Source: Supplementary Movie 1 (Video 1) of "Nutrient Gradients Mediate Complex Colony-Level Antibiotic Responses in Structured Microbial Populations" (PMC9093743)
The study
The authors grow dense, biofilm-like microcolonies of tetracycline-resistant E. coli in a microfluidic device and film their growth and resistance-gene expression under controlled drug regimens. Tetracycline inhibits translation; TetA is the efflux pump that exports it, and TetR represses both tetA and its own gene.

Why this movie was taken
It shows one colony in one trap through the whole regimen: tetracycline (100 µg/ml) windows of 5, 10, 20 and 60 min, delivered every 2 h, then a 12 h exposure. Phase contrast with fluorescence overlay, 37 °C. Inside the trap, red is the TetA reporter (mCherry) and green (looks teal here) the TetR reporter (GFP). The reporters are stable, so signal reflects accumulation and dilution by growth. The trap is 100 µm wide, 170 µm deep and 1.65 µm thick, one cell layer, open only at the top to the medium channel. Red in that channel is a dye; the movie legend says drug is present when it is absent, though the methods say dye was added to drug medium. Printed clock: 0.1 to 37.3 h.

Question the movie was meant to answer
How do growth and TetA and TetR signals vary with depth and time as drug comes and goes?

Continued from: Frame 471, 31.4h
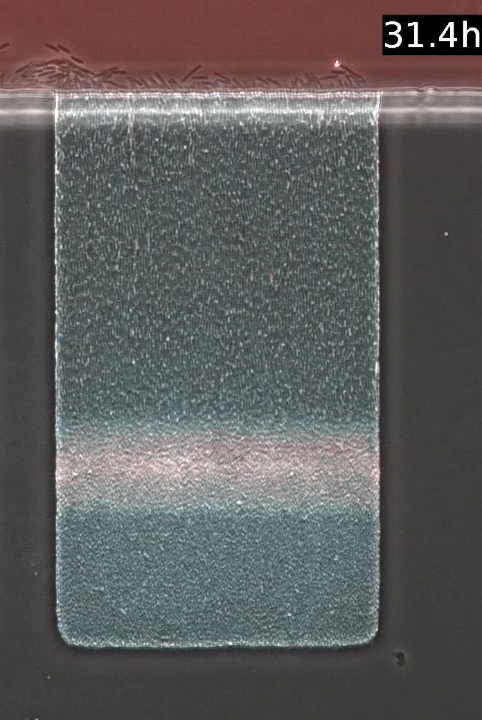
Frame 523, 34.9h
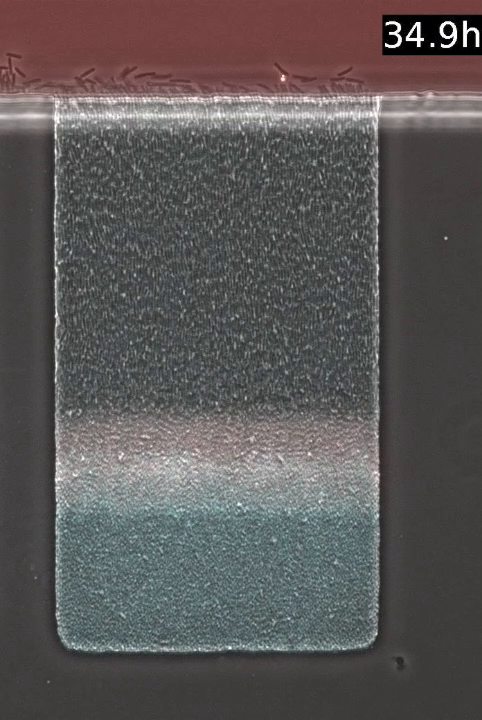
The growing layer has almost fully reset: about 90% of its TetR signal is gone by 33 h and nearly all by 34.9 h, with doubling near 22 min, and aligned rods still spill from the mouth. Below it, stalled cells still carry a record of the exposure, since without growth they cannot dilute it.

The marked fringe just under the boundary goes on gaining TetA signal until about 32–33 h, and the band's mouthward edge settles near 98 µm. This late gain, hours after drug removal, fits slow mCherry maturation. TetR is not exchanged for TetA: the fringe keeps most of its TetR brightness, which declines only slowly.

In the band's lower part, about 115–129 µm, both reporters now fade without growth or flow, TetA faster than TetR. The tint there drifts toward TetR for that reason, and no TetR is regained. Bleaching by repeated imaging, or slow loss of the proteins, could do this; dilution could not. The deepest cells, too, lose a little TetR brightness.

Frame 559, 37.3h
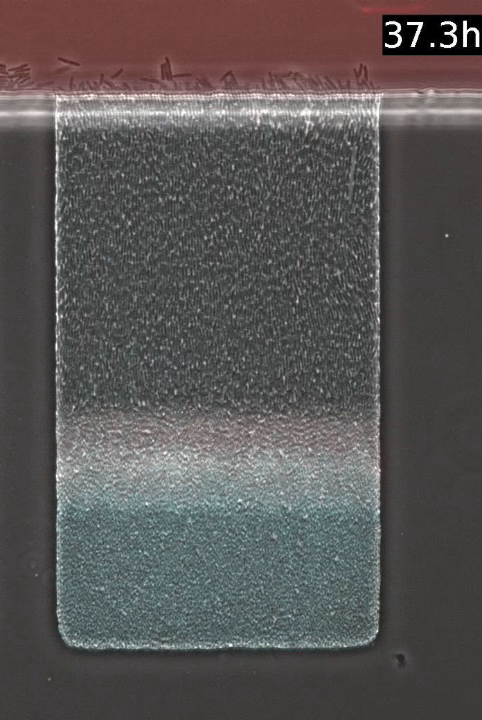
The colony ends in its drug-free steady state: growing cells keep renewing the upper layer with a doubling time near 22 min, while stalled cells beneath still hold reporters made around the long exposure. Aligned rods continue to spill from the mouth without visible TetR or TetA signal, consistent with sustained repression. The growth boundary stays near 98 µm, so nutrient supply and consumption still appear balanced there.

The TetA-marked band stays in place but dims further, and its TetR signal dims with it, somewhat more slowly. Its cells do not visibly enlarge or flow away, so growth dilution is an unlikely cause; bleaching from repeated imaging or slow protein loss is more plausible. The band's lower part looks more TetR-marked only because TetA fades faster. The deepest cells also dim very slightly.

About eight hours after drug removal, then, the reporters record past induction where growth has stopped, and current repression where it continues. The movie cannot show whether the stalled cells still have working pumps or could regrow.

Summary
This *E. coli* colony behaves as a one-way column: cells near the mouth grow, doubling in about 23 min without drug, and spill out, while cells deeper than about 100 µm shrink and stall, probably because those above consume the nutrients. The trap fills by 1.6 h and the two layers are set by 2.4 h. Each short pulse (about 6.6, 8.5, 10.5 and 12.5 h) switches on the TetR reporter throughout the growing layer and slows its growth (doubling 35 min after 5 min of drug, about 50 min after 20 or 60 min). Within minutes, dormant cells below start growing and push the induced front out. Growth then restores the dark, repressed state, stranding late-responding cells beneath.

In the long exposure (16.5–29.3 h), doubling first slows to about 60 min. Cells grown from below replace disordered, probably damaged front cells by 18.6 h and recover to about 32 min by 19 h and 26 min after 21 h, with steady TetR signal, while both reporters accumulate in a stalled band from about 20 h. After removal, growing cells are nearly clear by 33 h; stalled cells keep their reporters, slowly dimming, to 37.3 h.

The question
The movie answers partly: clearly for growth and TetR, less so for TetA. Growth occupies the upper 100 µm without drug (15.1 h), reaches about 115–125 µm after pulses (9.5, 13.4 h), and settles near 110 µm in sustained drug (25.9 h). TetR signal follows drug in growing cells within about 15–30 min and is diluted after removal; deeper cells respond weakly and retain it. TetA signal is conspicuous only in stalled cells, roughly 97–129 µm deep, from about 15 h and again from 20 h (25.9, 37.3 h), where TetR is also brightest. Growing cells probably carry weak TetA signal, masked by TetR: the mCherry channel rises there by about a third as much and falls about 15 min later after removal. Because stable reporters mix synthesis, maturation and dilution, pump levels in growing cells remain unknown. One trap cannot show reproducibility.

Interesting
First, dormant cells act as a reserve, repopulating the front after pulses and at 17–18.6 h. They speed up just as the cells above slow down, which supports nutrient release; I am confident of the replacement and fairly sure of its cause. Briefly raising the nutrient supply without drug, or slowing upper cells with another inhibitor, should awaken the same depths.

Second, TetA stands out against TetR far more in stalled cells than in growing ones. Slow mCherry maturation (about 70 min against 5 min for GFP in other E. coli, PMC3796512) with fast dilution explains the direction; whether it explains the whole contrast is uncertain. Swapping the two reporters, or using a fast-maturing red protein, would test it.

Third, even the deepest cells, which never enlarge, gain TetR signal from about 7 h, starting almost with the growing layer and stepping up after the early pulses, then level off by about 20 h. They probably make a little protein while starved, but oxygen-limited GFP maturation is possible. A constitutive GFP control and a translation label would separate these, and feeding in-trap cells would show whether they remain viable and resistant.

